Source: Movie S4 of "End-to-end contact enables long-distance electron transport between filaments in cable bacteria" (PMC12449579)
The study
The authors put sediment rich in freshwater cable bacteria (filamentous, multicellular, gliding; two Candidatus Electronema types were identified by sequencing) in one chamber of a glass microchamber slide and air in the other, 5 mm apart, with a thin water layer (about 90 µm) between. They film living filaments in this gap and test whether separate filaments interact.

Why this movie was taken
It is one of the recordings of filament movement in the gap, made with an optical microscope and camera. There is no fluorescent marker; the yellowish-brown colour is not a reporter. Single panel: printed arrows mark the sulfide (sediment) side at left and the oxygen (air) side at right. The authors added text labels and a red arrow in some frames. Scale bar 50 µm. No clock is printed; the frame interval, playback speed, objective and day of incubation are not stated for this movie.

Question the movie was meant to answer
How do individual filaments of different lengths move in the gap, and how do they behave relative to one another over time?

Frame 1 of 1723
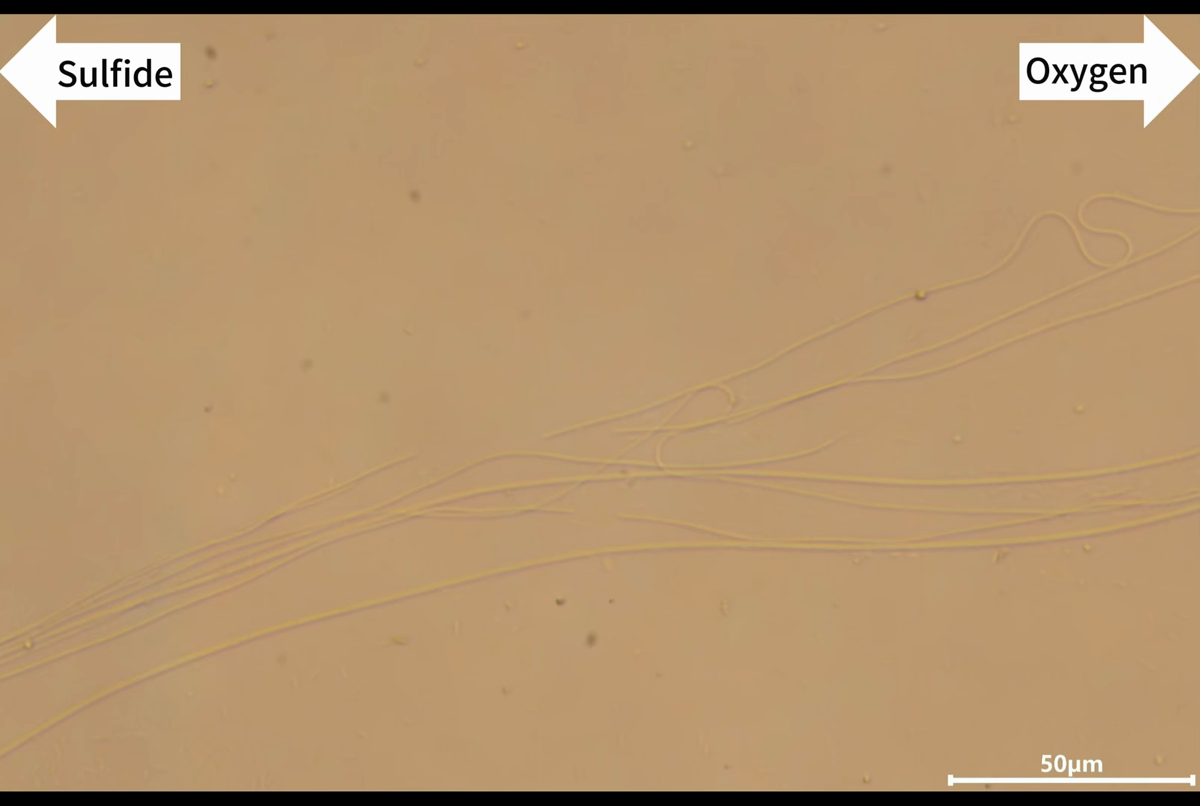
Each thread here is a cable bacterium, a chain of cells joined end to end that works as one organism. From other work, the cells share a periplasm carrying conductive protein fibres along the filament. Cells in sulfide oxidise it and send the electrons down the fibres to cells in oxygen, which reduce it, so one filament can live off two chemicals that barely meet. Filaments have no flagella and glide, probably on secreted material, which lets them reposition within the opposing gradients. The experiment asks whether separate filaments in the gap move independently or respond to each other.

Now the filaments already lie mostly along the sulfide–oxygen axis, gathered into a loose bundle toward the sediment and fanned out toward the air. Several run out of view at both sides of a field about 240 µm wide, a small part of the 5 mm gap, so their contact with either chemical cannot be judged. Others end in mid-field, some close beside neighbours. One thin filament bends into hairpins at the centre and another into serpentine loops toward oxygen, showing how flexible the chains are; such bends could come from a reversal or from compression by a blocked end. One frame cannot show gliding direction, or whether parallel filaments are attached or merely share a path.

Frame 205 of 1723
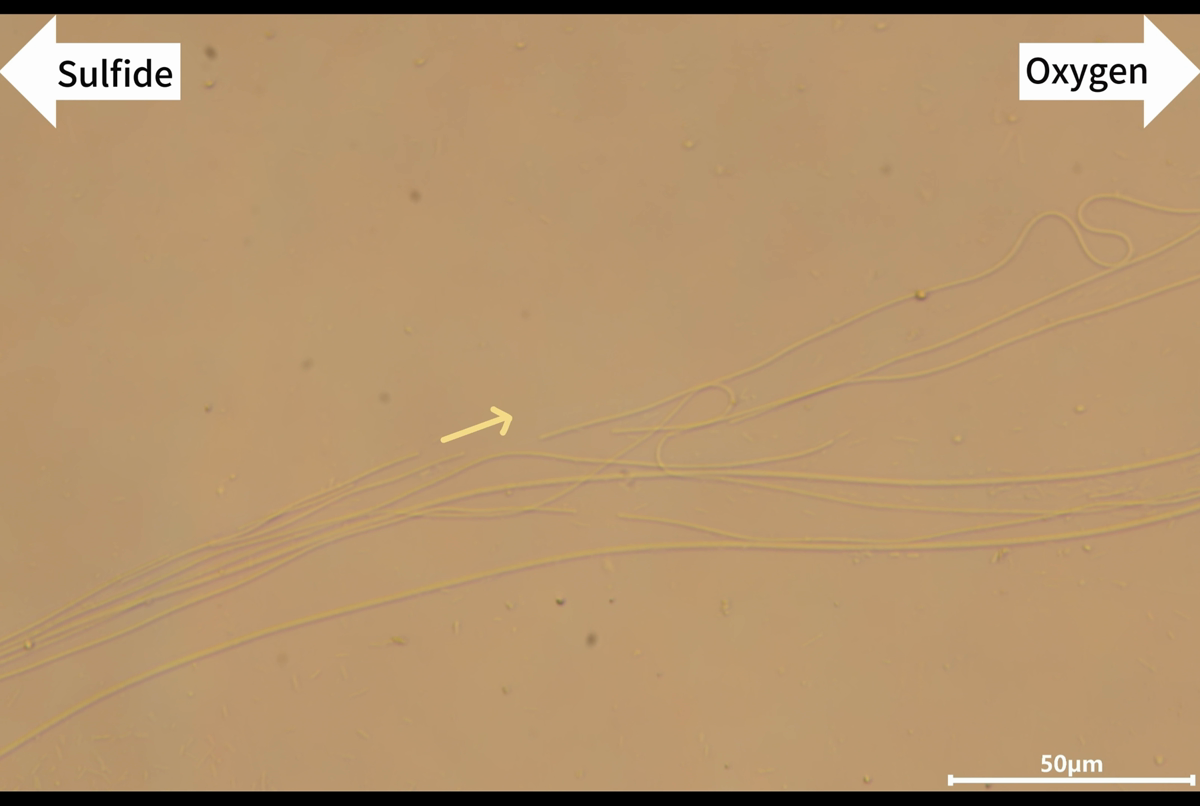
One filament is gliding toward the air while its neighbours hold almost still. Its tip is already moving along the sulfide-side bundle when the movie opens, and advances evenly by roughly 60 µm, about 0.3 µm per frame, while its tail comes into view behind it. It now pokes about 6 µm past the end of a stationary neighbour, where the authors' arrow marks its heading. Nearby particles and filaments stay put, so flow is not carrying it. Growth is unlikely, because the tail travels too and cable bacteria lengthen slowly in other work, though the missing frame interval prevents a real speed.

Filaments sharing this gap therefore move individually rather than as a bundle. The mover could be tracking the chemical gradient, or simply following the groove or secreted material along its neighbours; one pass cannot separate these. Its path points toward a filament end ahead, but they have not met. The nearly unchanged hairpins and loops give no sign of ongoing compression or reversal there.

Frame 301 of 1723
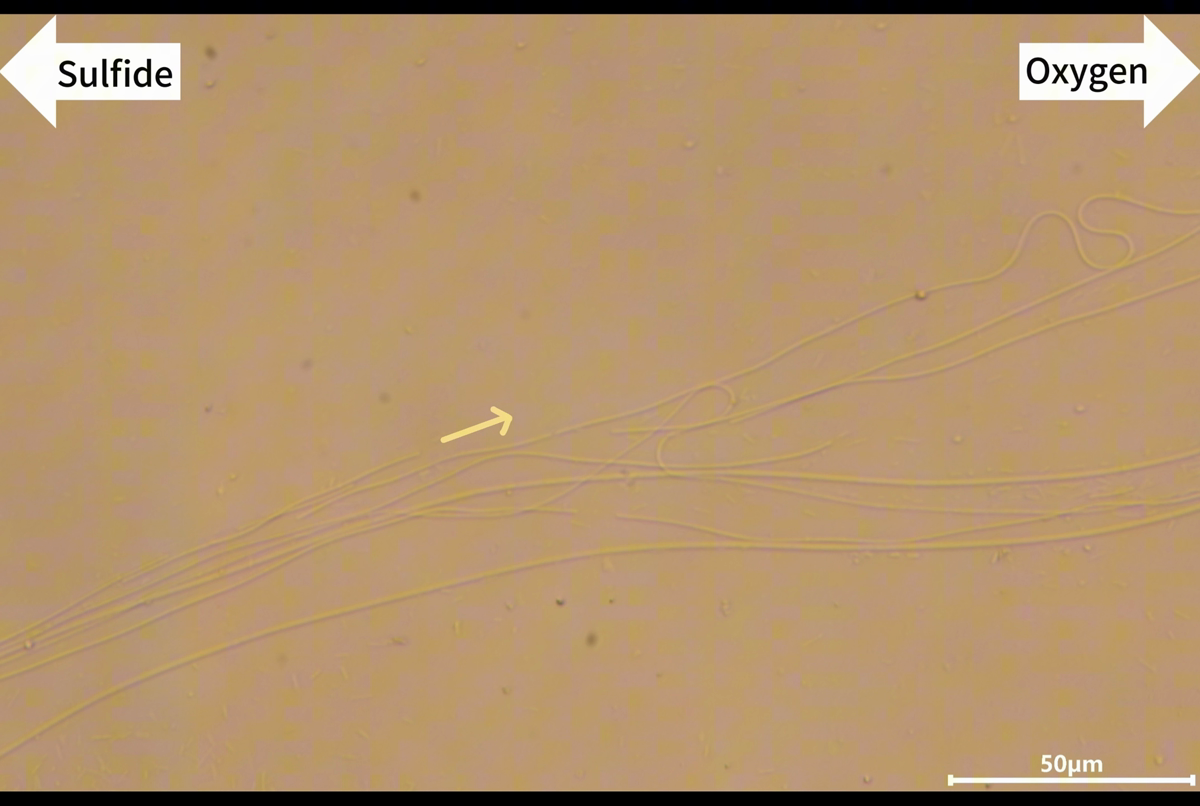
The gliding filament has reached the end of the filament ahead, and that filament has begun to move with it. The mover crosses the open gap, advancing about 18 µm, while the end ahead stays still until only about a micrometre separates the tips. That end then shifts about 3 µm toward the air, and the strand leading into its first bend sags sideways by about a micrometre. Neighbouring filament ends stay put.

This is what a push along the shaft would do: the partner moves as soon as the tips meet, and slack gathers at its nearest bend. The partner could instead have started its own gliding in response to touch or a very short-range signal.

The meeting is closely aligned, with no visible sideways search or deflection. That would fit the mover following secreted material or a track left along this line, though chance within a narrow bundle could look the same.

A break of about a micrometre stays visible between the tips, so true contact, perhaps through rounded ends or secreted material, is inferred. There is no sign of fusion. If the ends did connect electrically, electrons could pass between filaments, but this movie carries no readout of that.

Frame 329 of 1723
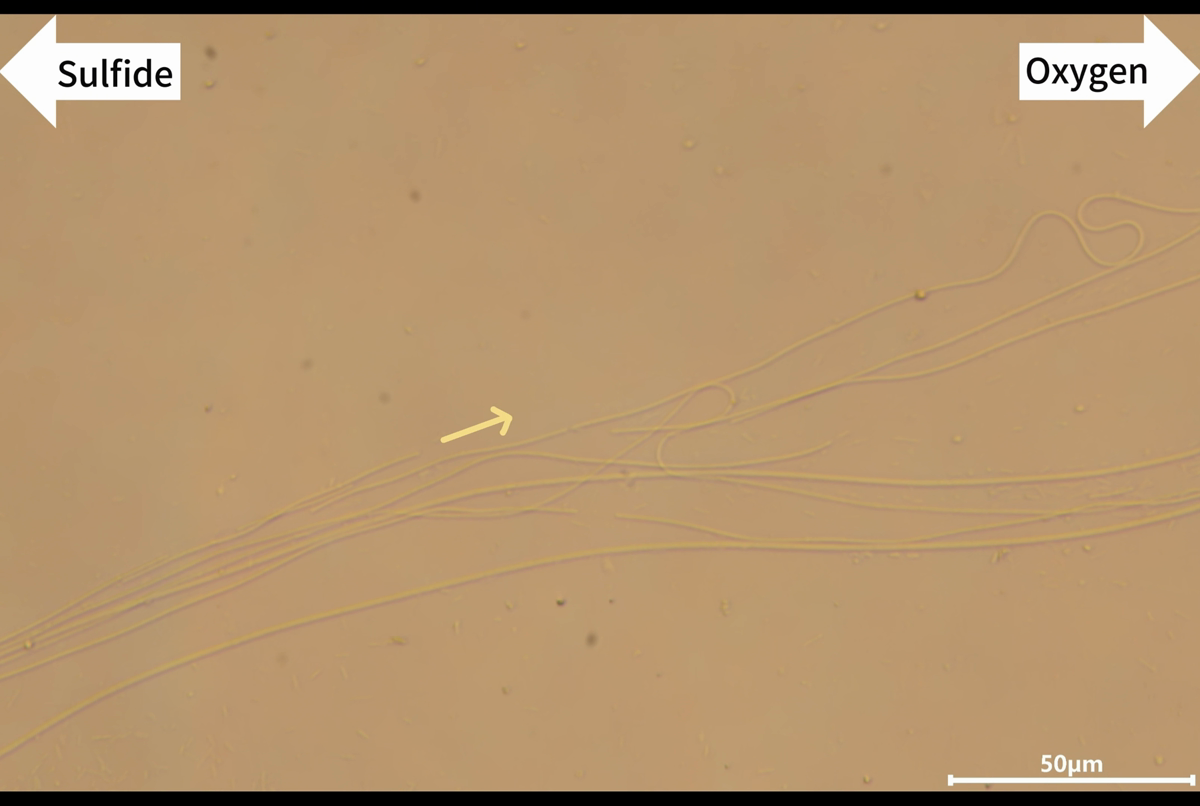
The two filaments are travelling toward the air together, one behind the other. The small break between their tips has moved on by about 4 µm, and neither tip has turned aside or slid past the other. The break stays about a micrometre wide, so the ends are closely abutted, or joined through material too faint to see, but not fused.

The filament ahead is taking the advance up in its bends. Its most oxygenward loop bulges 2–2.5 µm farther toward the air, while the particle beside its shaft and neighbouring filaments hold position. The particle's stillness shows the shaft sliding past it along its own path, rather than the field drifting.

The newcomer could be pushing slack into the loops, or the filament ahead could be gliding on its own. The timing, directly after the ends met, favours pushing, but force itself cannot be seen. Travel together would also follow if the ends stuck, so adhesion is not yet tested; a reversal by one of them would do that.

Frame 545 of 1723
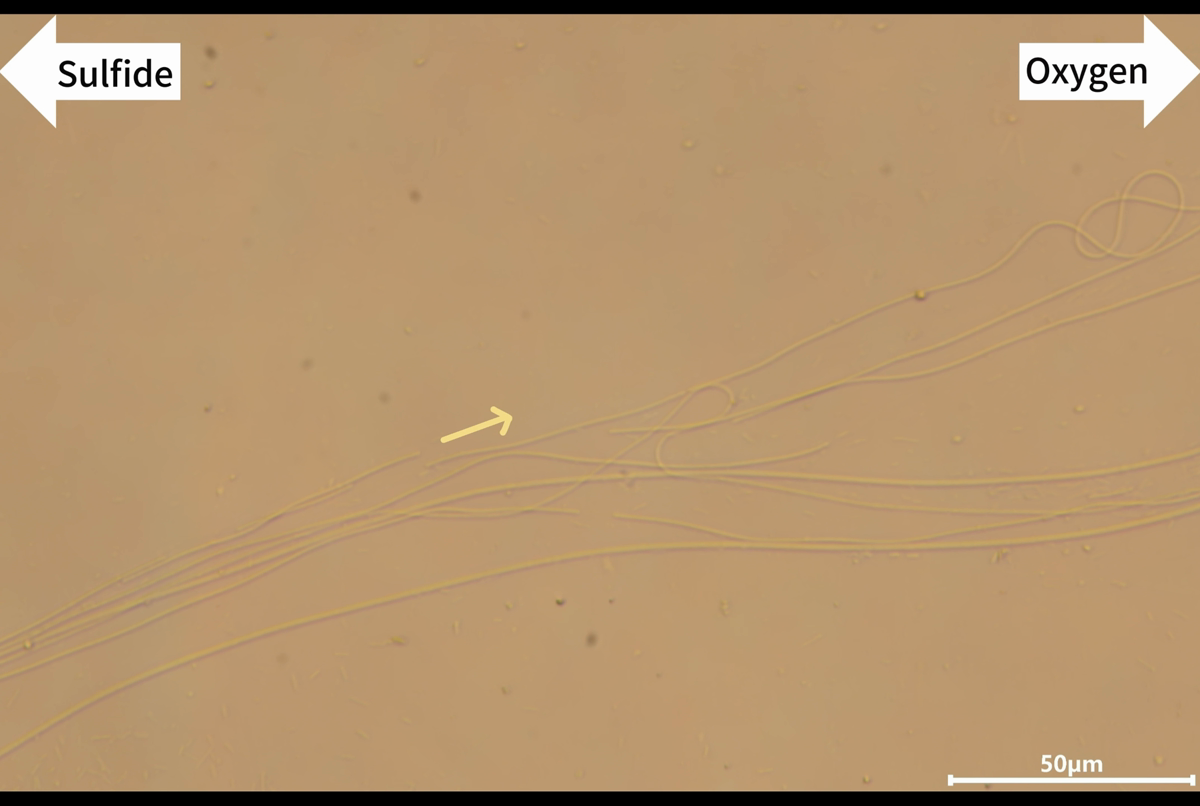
The short filament and the filament ahead are still travelling toward the air as a pair. The filament ahead keeps feeding length into its oxygenward bends, which swell, cross over themselves and become a large coil. The particle beside the shaft does not move, so the chain is gliding along its own path while its more oxygenward part advances more slowly or is held.

Behind the meeting point, a free end now lies beside the stationary neighbour's tip. It is the tail of the first mover, which is therefore a short filament of about 55 µm. The small break between the two has moved about 24 µm, roughly matching the length added to the coil, and has neither opened nor given way to sliding past. The pair moves at about 0.12 µm per frame, less than half the mover's pace when it was alone. Such slowing on meeting the partner is what a filament working against a load would show.

Who supplies the force is still not settled. The newcomer may be pushing, but the shaft shows no buckling, so cells along both filaments may be gliding. Adhesion is unproven; a reversal would test it better.

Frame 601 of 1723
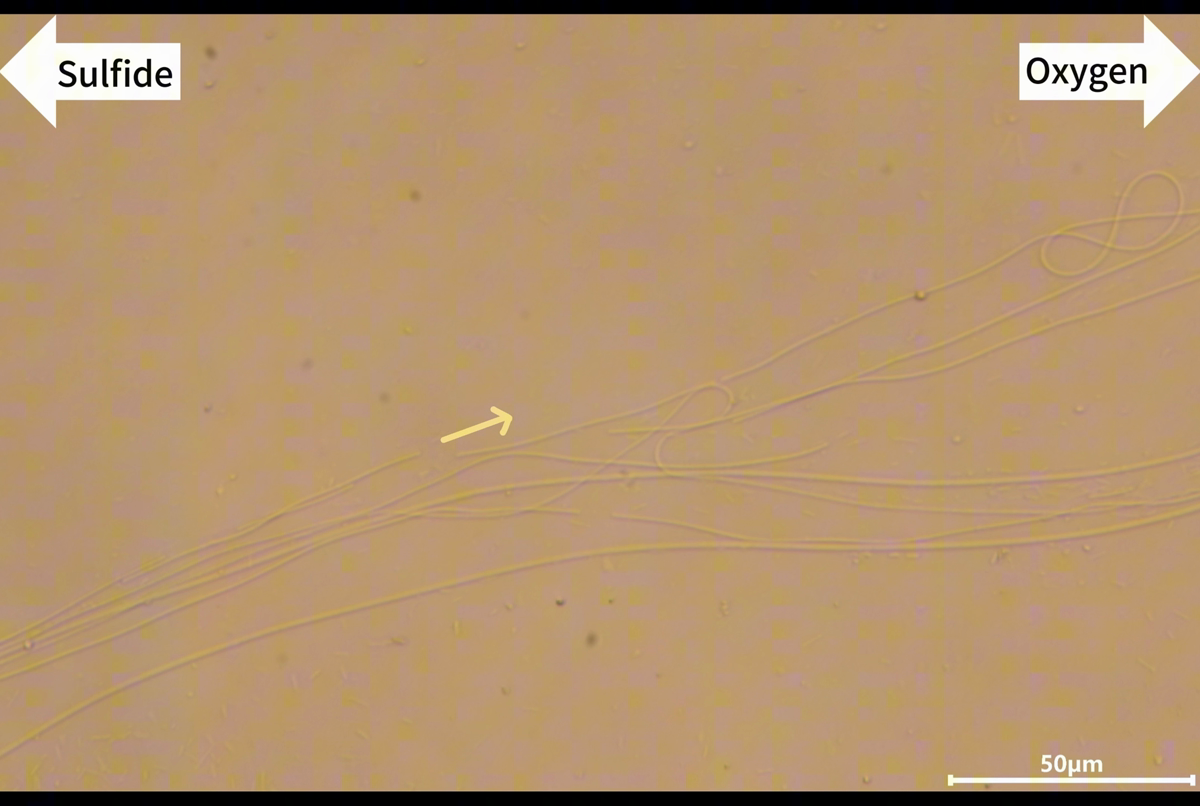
The two filaments are still gliding toward the air as a pair, at about the same pace as before or slightly faster. The trailing end of the short filament has pulled about 6–7 µm further from the stationary neighbour's tip, leaving clear space between them. The small break between the pair has travelled about 7 µm without opening, although compression noise blurs it in this frame, so the movement remains coordinated end to end.

The filament ahead is taking up the added length by reshaping its coil into a cleaner figure-eight. Its near lobe spreads about 7 µm back toward the sulfide side, while the far loop hardly moves and the hump leading into the coil flattens. The part beyond the coil therefore is not carrying length away as fast as it arrives. It may be held, or cells there may be gliding the opposite way; that part leaves the field, so these remain open.

The shaft stays smooth and unbuckled, so bending is confined to the coil. This still cannot separate pushing by the newcomer from gliding by both filaments.

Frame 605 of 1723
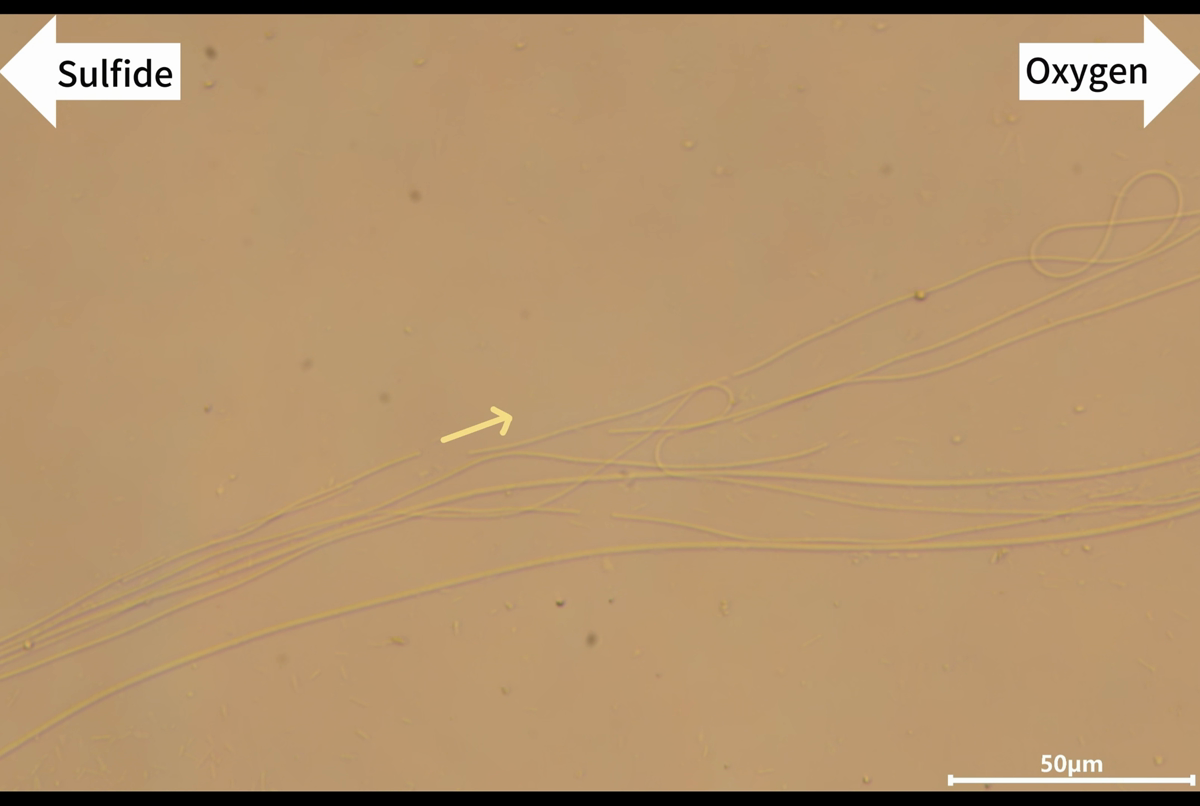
The short filament is still travelling with the filament ahead. Its trailing end is about 2 µm closer to the air, and the near lobe of the coil has swollen by about 2 µm. Nearly all of this appears in one step as the image refreshes, so it is accumulated gliding rather than a burst of speed.

The clearer image shows the tiny break, with a slight sidestep, in the line beside the central hairpin. It has moved toward the air by about as much as the tail. That is how a junction carried along by both filaments would behave, and it confirms a length of roughly 55 µm for the short filament.

The ends may overlap slightly, touch through secreted material, or be separated by a micrometre or so. The junction therefore supports coordinated gliding by two distinct filaments, not fusion, and says nothing about electrical contact.

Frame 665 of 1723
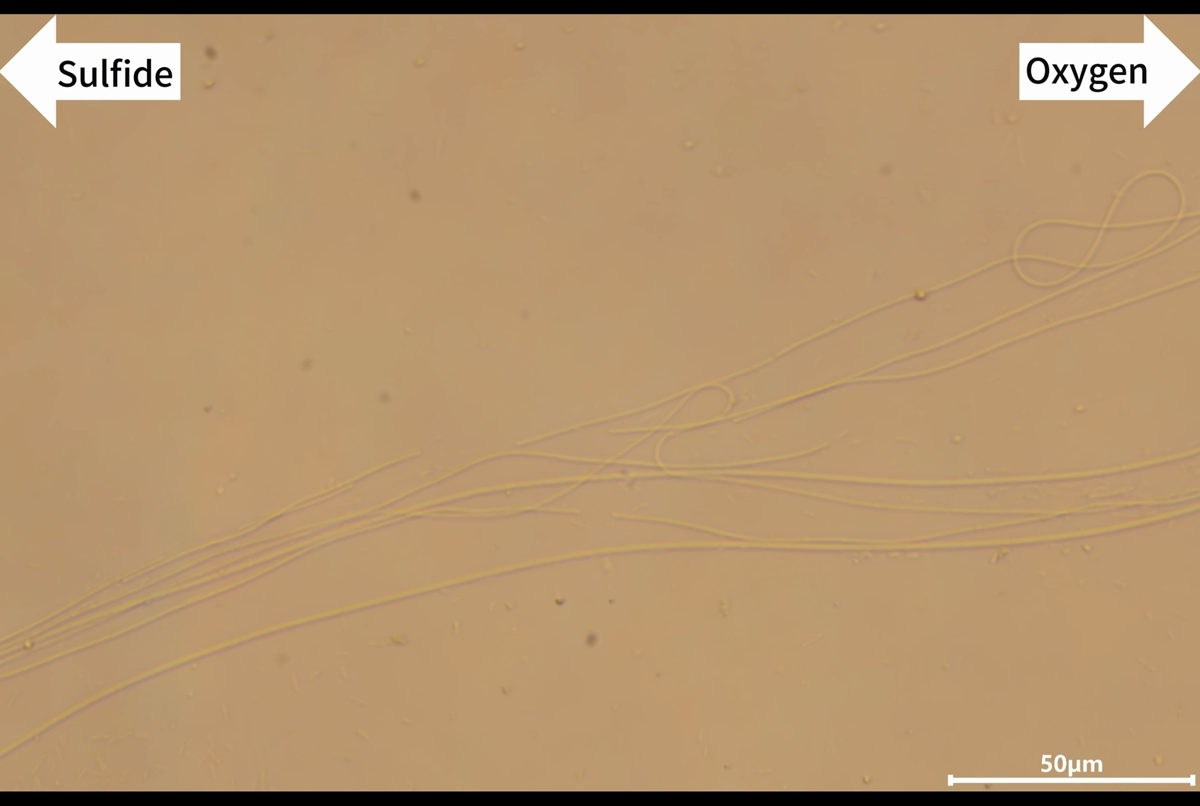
The short filament and the filament ahead are still gliding as a matched pair, and this interval tests that better than before. The short filament's tail and the small break beside the hairpin have each moved about 10 µm toward the air. The mover therefore keeps its length of about 55 µm, and the break travels with the filaments, as a real junction should. Neither end visibly slides past or falls behind.

The filament ahead bends the incoming length into the near lobe of its coil, which spreads another 4 µm or so toward the sulfide side and rounds out. The far loop barely shifts, so the portion beyond still carries little length away.

Matched speed fits contact through secreted material or pushing, but two filaments gliding independently at the same pace could look alike. The filament ahead showed no clear movement until contact, which makes coincidence less likely, though this is one encounter. The straight shaft suggests cells along it share the propulsion, or that pushing meets little resistance.

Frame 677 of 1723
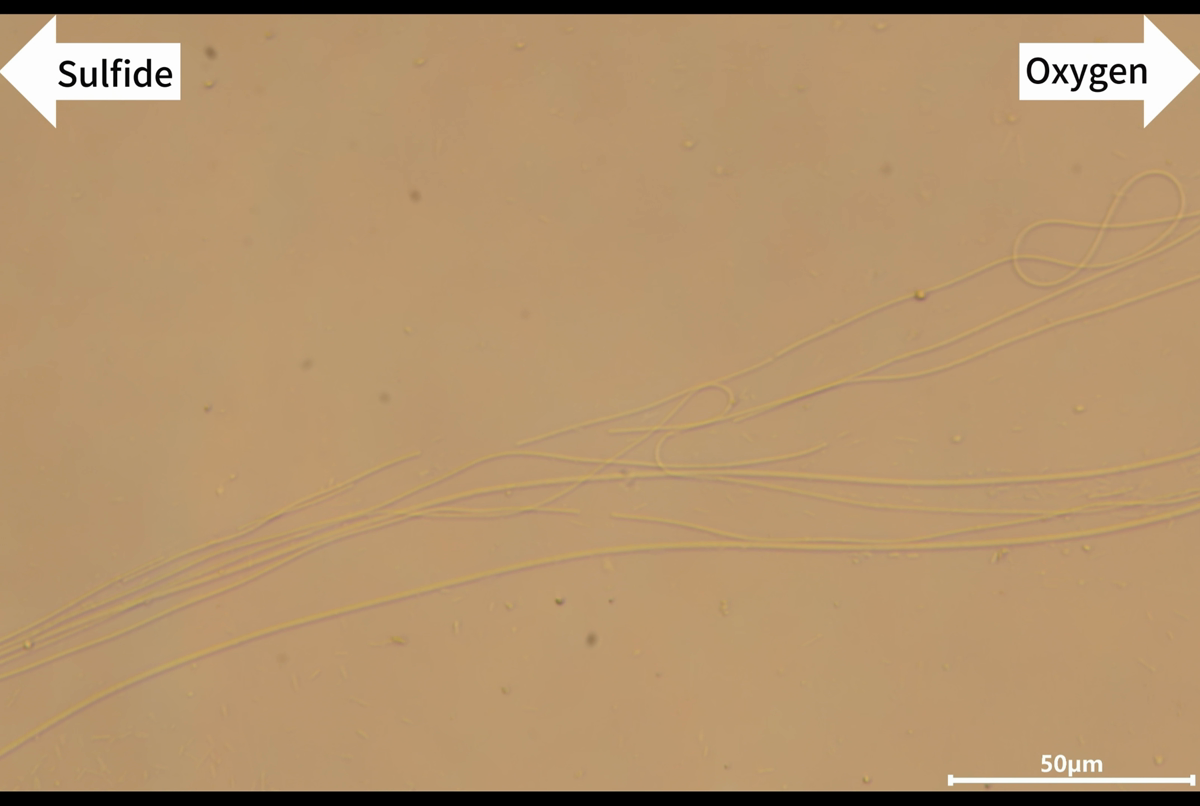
The paired filaments show no advance over this short interval. The short filament's tail, the small break beside the hairpin and the near lobe of the coil all keep exactly their positions, where their recent pace would have carried the tail and break about 2 µm toward the air. The picture of moving filaments is renewed only about every fifteen frames, and this interval falls between two renewals, so there is no reason to infer a real pause.

For the same reason this interval gives no test of a mechanical link or of strain in the coil. What stands is the earlier evidence: the two have kept the same pace since their ends met, with the break carried along between them and the extra length going into the coil of the filament ahead. Renewed advance, a stall or a retreat by one of them would say more about which filament drives the movement.

